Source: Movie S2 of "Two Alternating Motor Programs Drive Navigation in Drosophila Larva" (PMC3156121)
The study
The authors track freely crawling second-instar Drosophila larvae on agar while the temperature is varied, and measure how individual body segments move during forward crawling and during changes of direction.

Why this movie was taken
It is one example of a reorientation maneuver, recorded during warming (sine wave, 14-16°C, 2 min period). The larva (w;Mhc-GFP c110/CyO) carries GFP fused to myosin heavy chain, so muscles fluoresce; contraction tends to raise local brightness. Right panel: the larva, kept in view by a moving stage, with its outline, red segment boundaries placed by hand and blue centerline points; in the paper's scheme green marks the head. Upper left: kymograph of fractional intensity change, head at 0, left side positive, right side negative, tail at both ends. Lower left: logarithm of right/left segment length ratio (zero means equal sides). The vertical red line appears to be the time cursor; in the first frame it already sits at the end of the axis. Images were acquired at 8 Hz; the axis spans about 7.8 s. No scale bar.

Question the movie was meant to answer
Which body segments contract, on which side and when, as a larva changes direction?

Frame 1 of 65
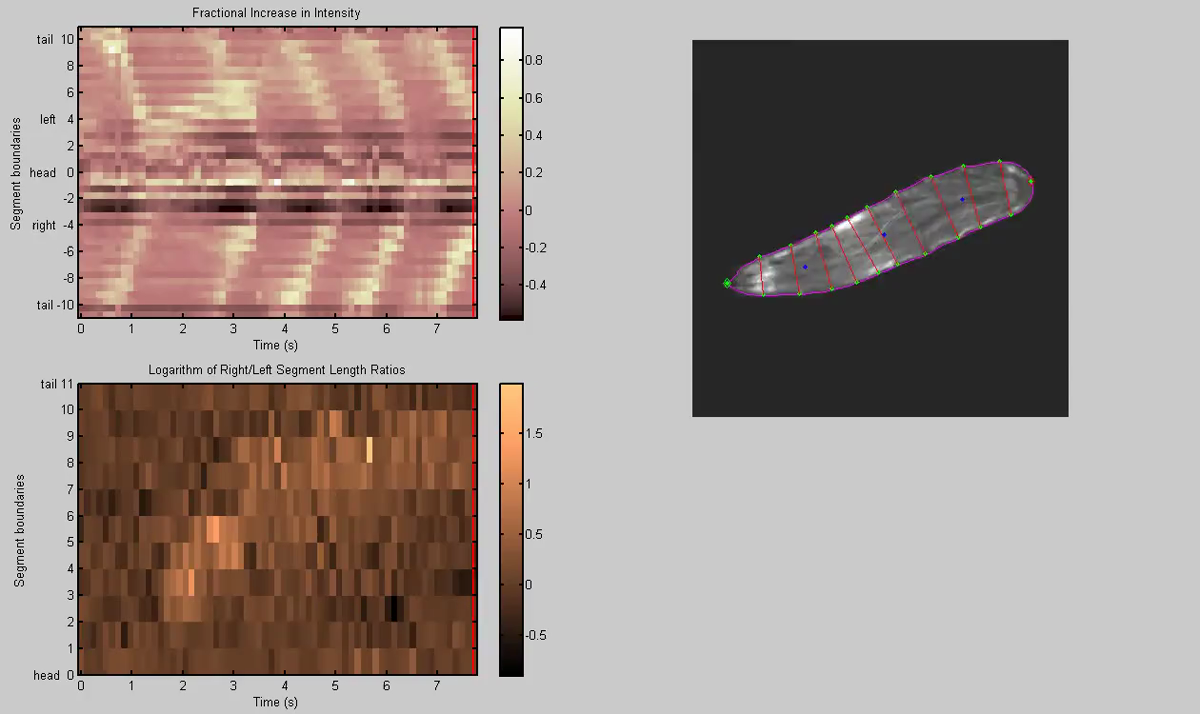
A crawling larva is a fluid-filled tube whose segments each carry left and right sets of body-wall muscle, labelled here through GFP-tagged myosin heavy chain. From other work, segmental motor circuits in the nerve cord activate these sets in sequence from tail to head. Each segment shortens and moves forward, then relaxes as the wave passes. Turning requires the two sides to shorten unequally, and the movie asks where that imbalance begins and how it spreads during warming.

At this moment the larva is nearly straight and apparently in mid-stride. Its segments just anterior to mid-body are short and bright at both flanks, while the posterior segments are long and dimmer, as expected once a wave has passed them. One flank is brighter, but with so little bend this need not mean a turn. The bright patch near the head probably includes feeding-apparatus muscle.

The plots already cover the whole record, and the cursor sits at their end, so I would not assign this posture a time from them. They show tail-to-head waves on both sides, interrupted at about 1.5–3.3 s by left-sided brightness and shortening in anterior and middle segments: the candidate turn.

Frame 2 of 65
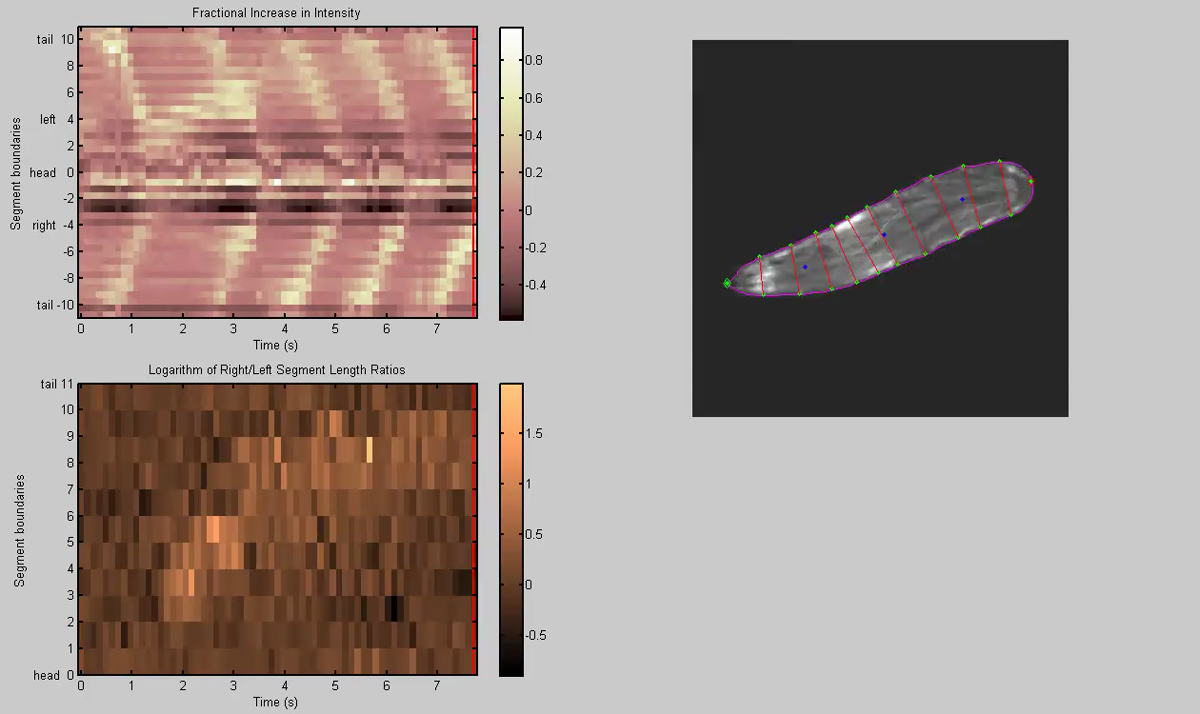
The larva's muscles show no measurable change: the same segments just anterior to mid-body remain short and bright, the outline is identical, and the time cursor has not moved. I would read this as a held image rather than a pause in crawling. The larva's own record shows each wave running from the tail to the anterior segments in roughly a second, so a true 8 Hz step should have carried the contraction forward by about one segment.

The held posture does fit the cursor's position better than I allowed earlier. Near 7.7 s, the kymograph has both flanks bright around boundaries 4–6, where the larva is shortened now, whereas at time zero it shows no wave there. This is probably the end of the record, with the larva in an ordinary forward stride well after the candidate turn, although earlier strides pass through a similar state.

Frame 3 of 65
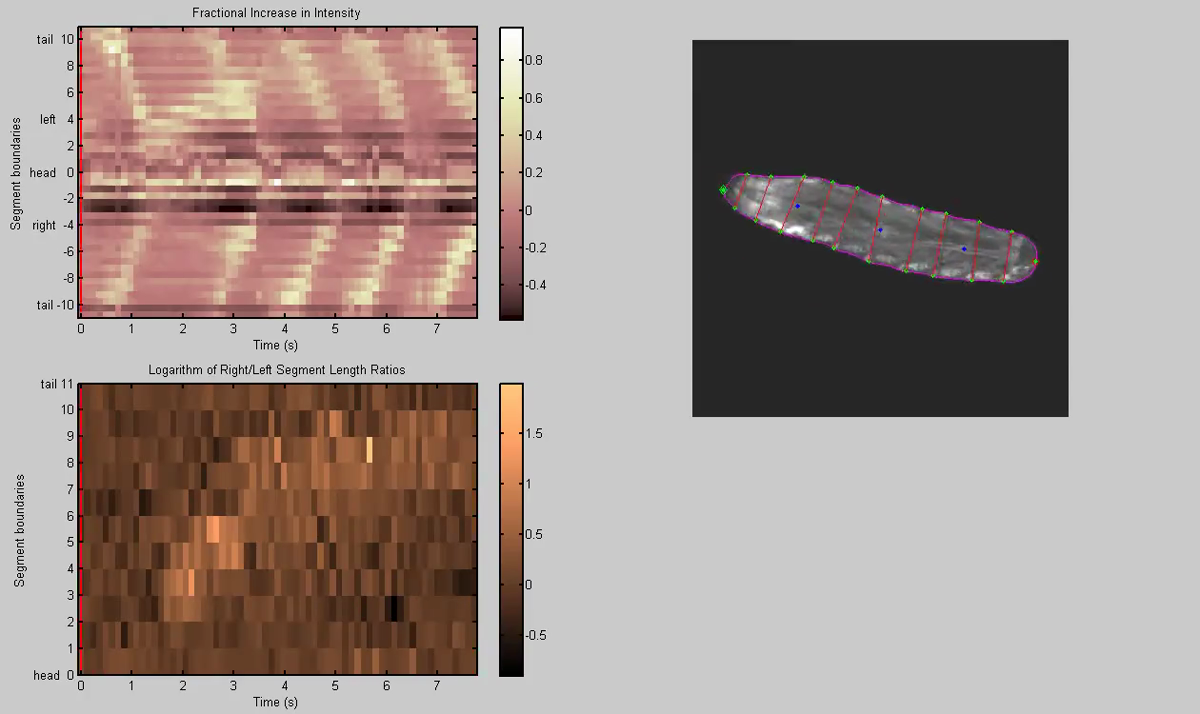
At the true start of the record the larva is between strides, with no peristaltic wave crossing its middle or posterior segments. Those segments are fairly evenly spaced, and the kymograph shows the next wave starting at the tail only a few tenths of a second later. The head end is drawn in, its first segments short and bright, probably because the previous wave has just finished there, though feeding-apparatus muscle may add to the signal.

The left flank is brighter in the anterior segments, but left and right lengths are similar and the body is nearly straight, so I would not call this the beginning of the turn.

The cursor's reset to zero supports reading the first two images as the record's end; the larva did not swing round between frames. Comparing that end posture with this start, its axis has rotated roughly 30° to its left. That fits the left-sided shortening plotted at 1.5–3.3 s, which should bend the head leftward.

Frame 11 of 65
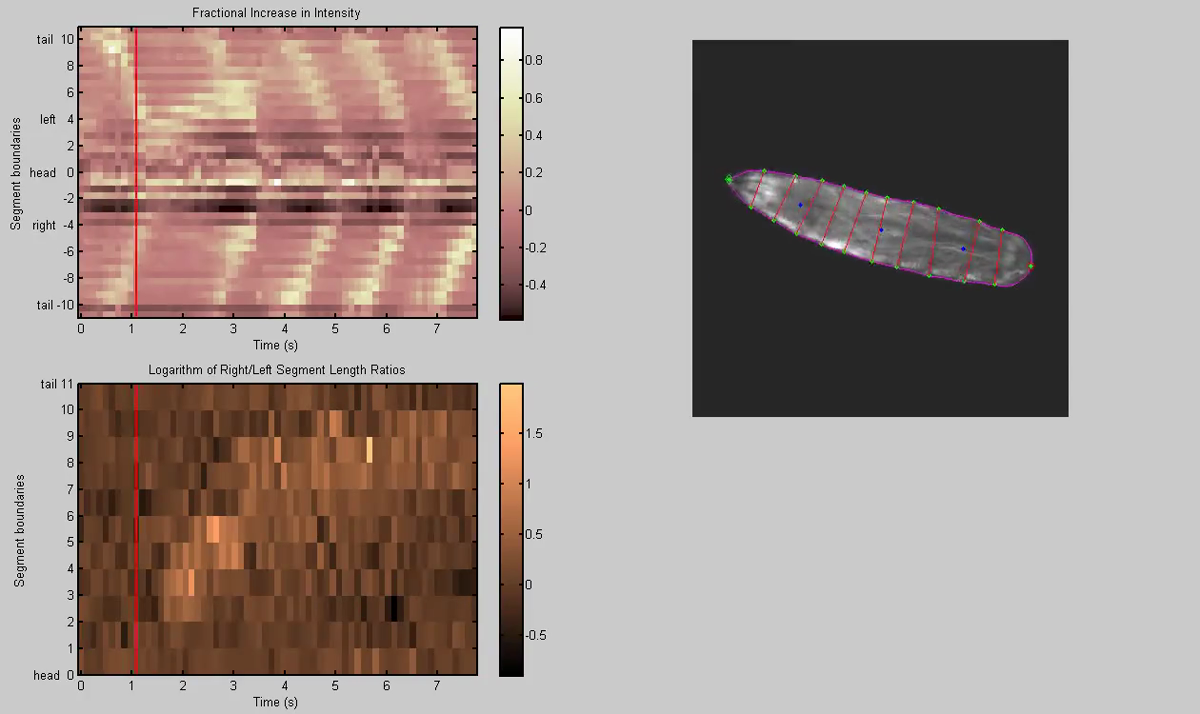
The larva has completed most of one forward stride, with a contraction wave running from its tail to its anterior segments in roughly half a second. First the head end extended, lengthening the body. Then the last few segments shortened and brightened on both flanks as the tail was drawn forward, most strongly at about 0.5–0.7 s. By 1.1 s those segments are dim and lengthening again, while the segments anterior to mid-body are short. This is probably sequential activation by segmental motor circuits, with muscles relaxing behind the wave.

The wave reaches both sides almost together in the kymograph, and length ratios stay near zero, so the larva is still crawling essentially straight. The left flank is brighter around segment boundaries 4–5, but it was also brighter at the tail. As the previous stride ended, the left flank around boundaries 2–4 stayed bright until about 0.4 s while the right was already dim, and no bend followed. A left excess at this stage is therefore not by itself a sign of steering, and some of it may reflect body roll.

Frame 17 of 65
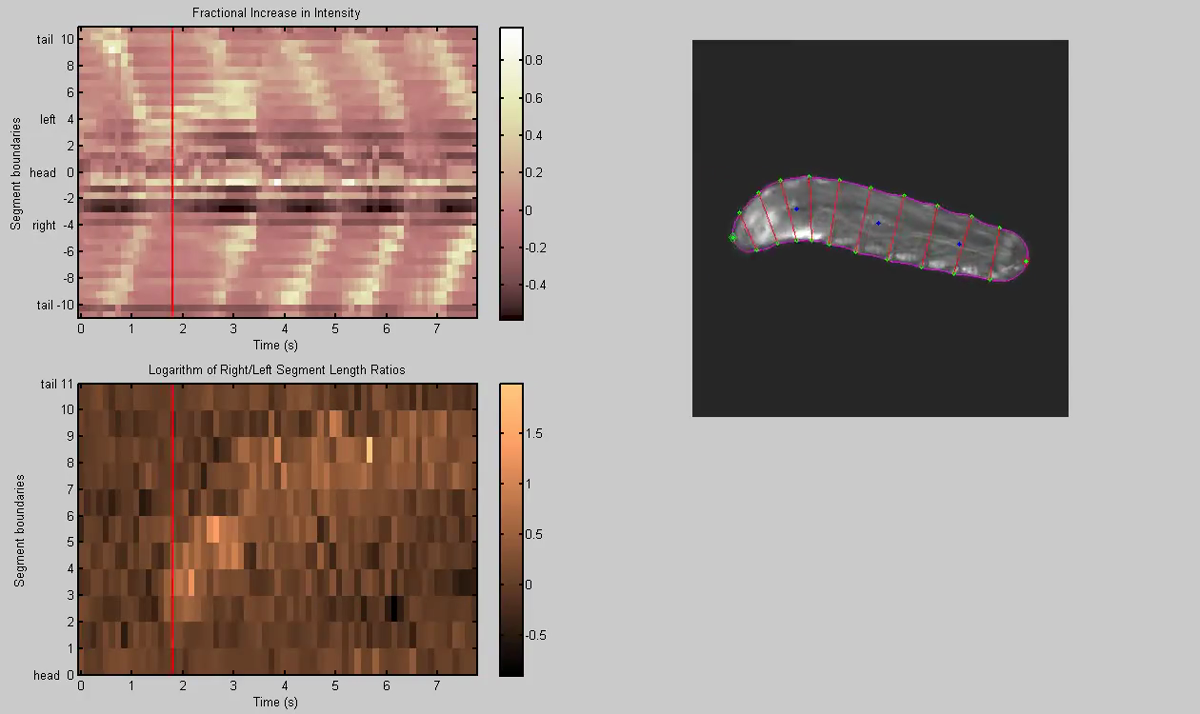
The larva has stopped peristalsis and swung its head to the left, using one-sided contraction of anterior muscles. Until about 1.5 s it stays straight while the stride's wave finishes in the head segments, which become short and bright. No new wave starts at the tail. Then, within roughly one 8 Hz step, the front segments turn by about 30°, and by 1.8 s the bend has deepened by roughly 10° more while the middle and tail stay nearly in place, probably anchoring it.

The left flank inside the bend is short and very bright around segment boundaries 3–5, whereas the right flank is stretched and dimmer. The length ratio rises only now, first between boundaries 2 and 4 and then up to 5. The left flank does two different things. At boundaries 3–4 it stays bright after the wave arrives while the right fades as the head swings. At 4–5 both flanks brighten with the wave and fade together by about 1.4 s, and only the left brightens again as the body bends. So the front of the bend may be left muscle that fails to relax, while its rear is either newly contracted or passively compressed. In other work, turns begin with one-sided output from thoracic segments that spreads into the first abdominal ones (PMC4446794), which would fit both.

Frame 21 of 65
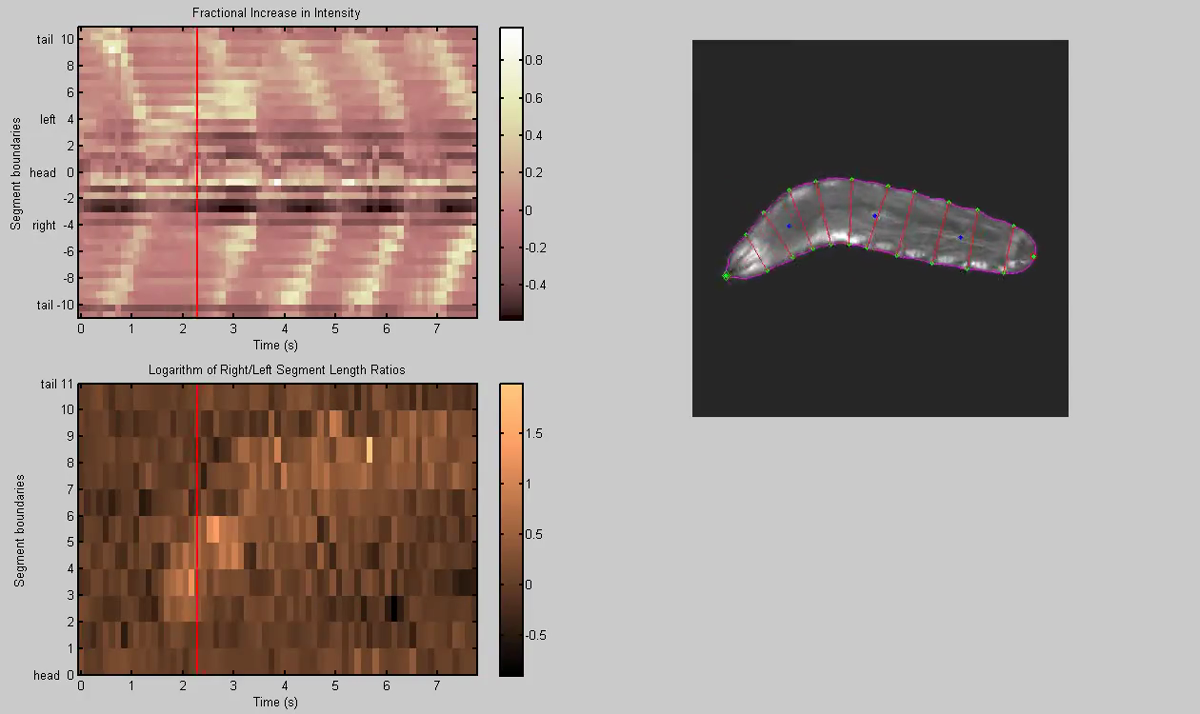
The larva is now extending its head along the new heading while the bend passes back to more posterior segments. From 1.8 to about 2.15 s the leftward bend deepens gradually and the head stays blunt. Then, in about one 8 Hz step, the front segments lengthen, straighten and taper to a point. The tail hardly moves, so it probably still serves as an anchor. Relaxing longitudinal muscles and pressure in the body fluid probably drive the extension, but neither is measured here.

The inside of the bend, short and bright on the left flank, has moved from around boundaries 3–5 to about 4–6. The length ratio agrees: asymmetry drops between boundaries 2 and 4 and rises between 4 and 6, though hand-placed boundaries may sharpen this switch. Head segments thus appear to leave the bend as segments behind them take it up, either by recruiting their own left muscles or by passive folding. The tail's next wave is only just due in the kymograph.

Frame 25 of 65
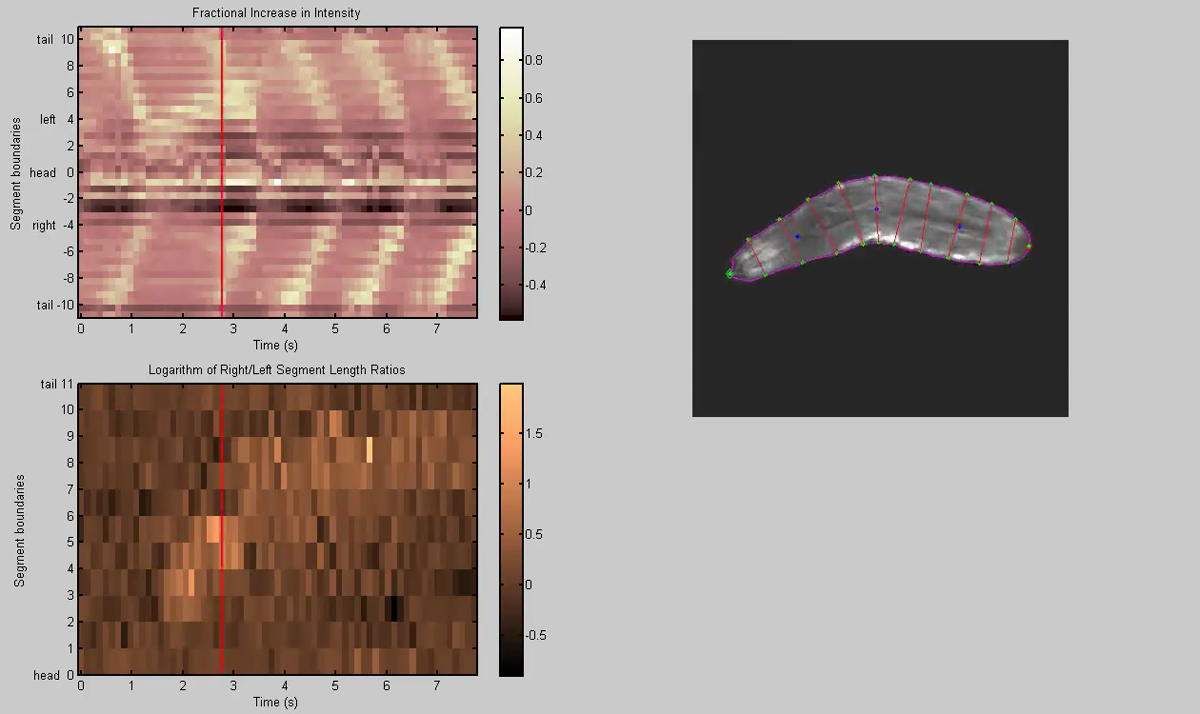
The larva now restarts forward crawling while still bent, so a new peristaltic wave and the turn share the same body. From about 2.4 s the last segments brighten and shorten, and by 2.8 s this posterior contraction fills about boundaries 7–10, with the tail end still bright. The kymograph shows the wave on both flanks, though on the right it stands out as a clean diagonal, and on the left it runs toward brightness already held at boundaries 4–7.

Segments ahead of boundary 4 are long, dimmer and nearly straight, so the head stays committed to the new heading. The bend is concentrated between boundaries 4 and 6, where left edges are less than half the length of the right. Left muscles there are probably still contracted, though passive folding could add to this. The arriving wave should show which: active muscle would have little left to shorten on that side.

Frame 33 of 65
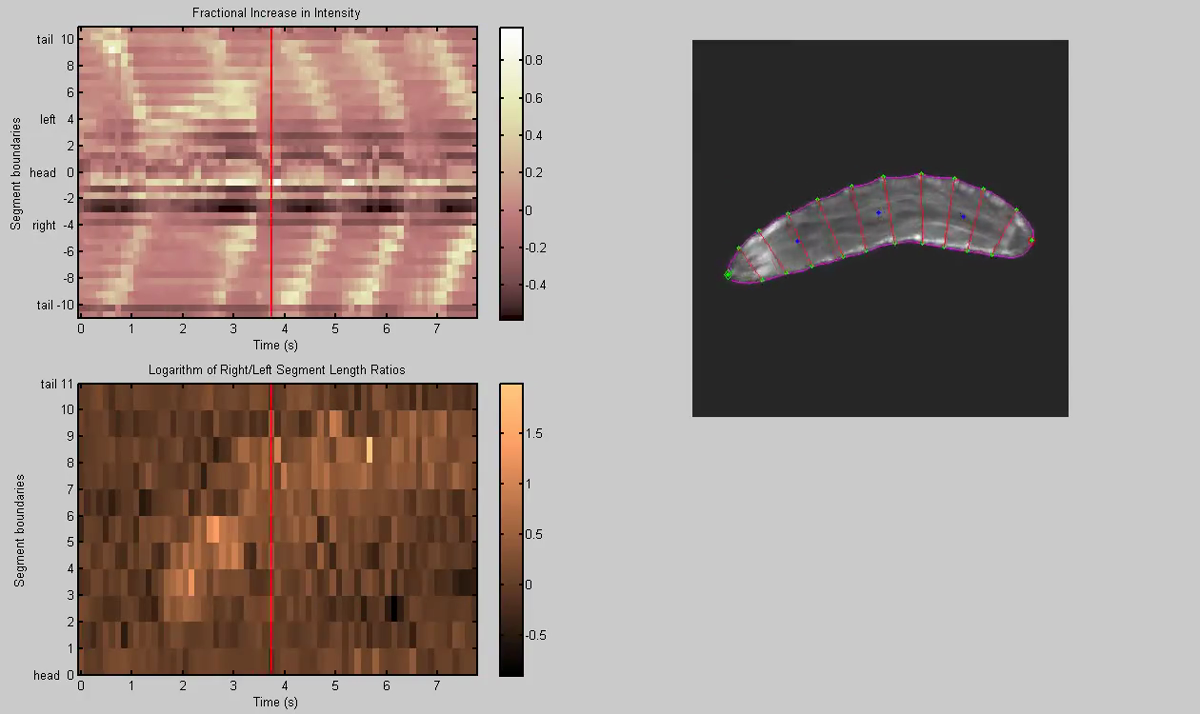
The larva carries its restarted wave through the bend and out to the head, and the corner passes back to more posterior segments. Between about 2.9 and 3.3 s the right muscles around boundaries 4–6 brighten and shorten beside a left flank that is already short. By about 3.25 s the two sides are nearly equal in length at 4–5, while at 5–6 the left is still shorter, so the wave probably reduces the bend by drawing in the stretched side. The contraction then crosses the straighter anterior segments, and by 3.6 s it has left the head segments short and bright.

Left brightness held at boundaries 4–7 ends as the wave passes, first at 6–7 and by about 3.5 s at 4–5. This favours active left muscle that relaxes as the wave passes, though passive folding would unfold then too.

The remaining curve is gentler and lies mostly behind boundary 6. Length asymmetry now appears at 7–9, where left brightness is raised only modestly, far less than it was at 4–6 during the turn. These segments are probably following the head's path passively. At 3.75 s the tail is starting another wave.

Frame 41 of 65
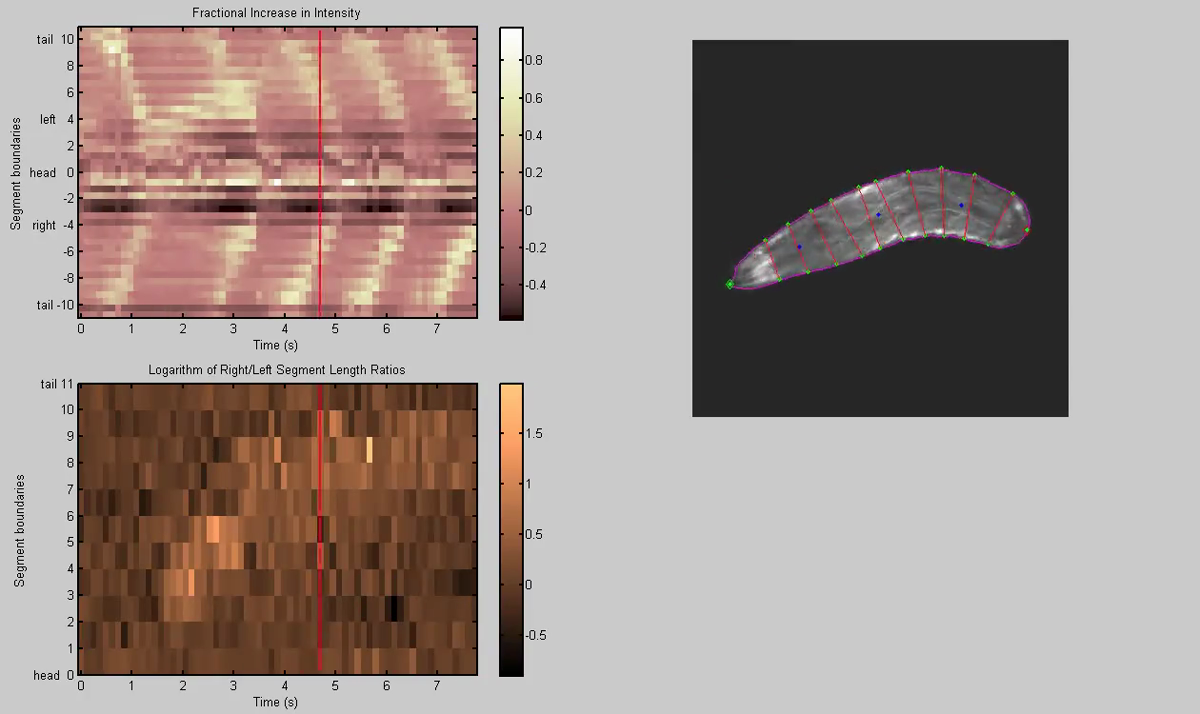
The larva has gone back to ordinary forward peristalsis along its new heading, with no new steering visible. Around 4.1 s the head extends to a point as the tail segments shorten. The contraction then passes through boundaries 7–10 at about 4.2–4.4 s and reaches boundaries 4–6 by 4.7 s, while the segments behind it lengthen again. This is close to the pace of the straight stride before the turn, so the remaining bend does not noticeably delay the wave.

Both flanks contract nearly together in the kymograph. The fractional rise at the rear is larger on the right, the outside of the curve, but that side starts dimmer and the two flanks reach similar brightness. Stretched right muscle simply has more shortening to do, perhaps, or body roll dims that side beforehand.

The front is nearly straight, and the left-shorter asymmetry stays mainly between boundaries 7 and 9. The left flank there is modestly bright before the wave and returns to about that level after it, rather than being held strongly as the inner flank was during the turn. That fits slight folding of rear segments that passively follow the path.

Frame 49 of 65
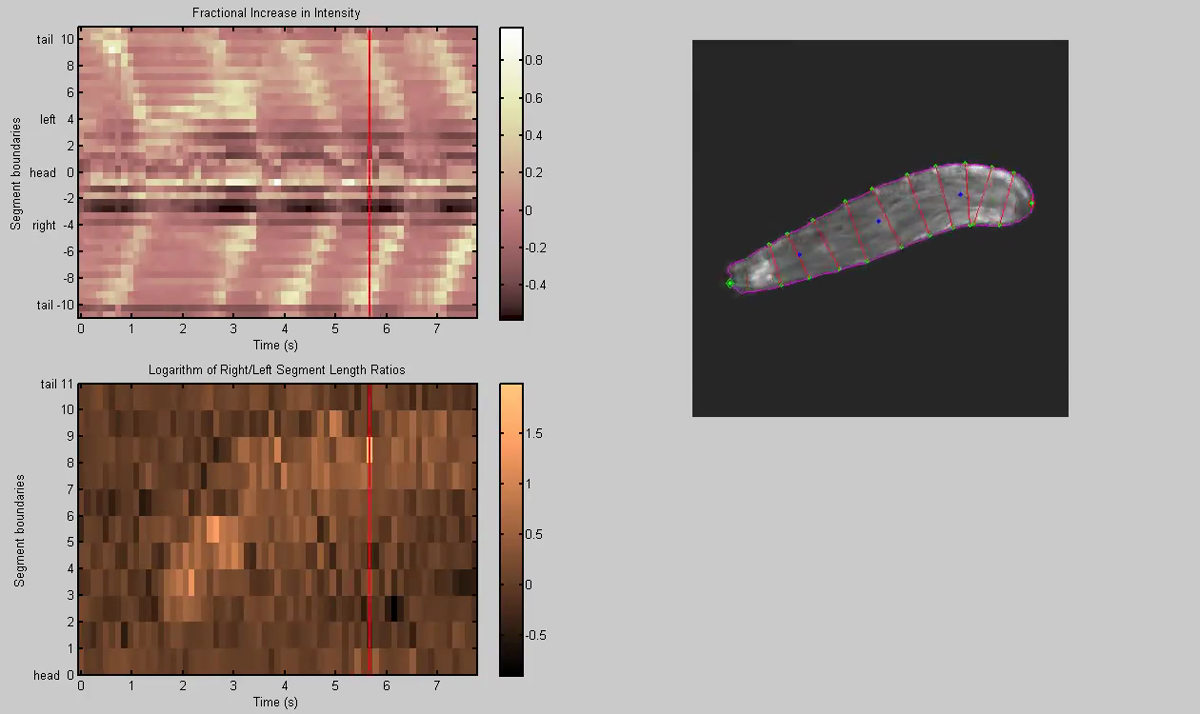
The larva finishes one stride and starts the next, and its remaining curve is handed further toward the tail. The old wave leaves the middle segments dim and long and reaches the first few by about 5.0 s, making them short and bright. Around 5.2–5.3 s a new wave begins at the tail, and by 5.7 s the segments behind about boundary 7 are short and bright while the straight middle has relaxed. Tail waves now start roughly every 1.4 s, so the stride rhythm is restored, unlike the longer gap during the turn.

The fractional rise at the rear is again larger on the right flank, outside the curve, although the left edges are shorter. The right starts dimmer, and both flanks reach similar brightness as they contract. The rear muscles therefore show no left-sided drive that would explain the curve, which favours passive bending over active steering, though body roll could also alter the balance. The very high length ratio at boundaries 8–9 lasts a single time point, where hand-placed boundaries nearly meet on the inside, so I would not read it as a new left contraction.

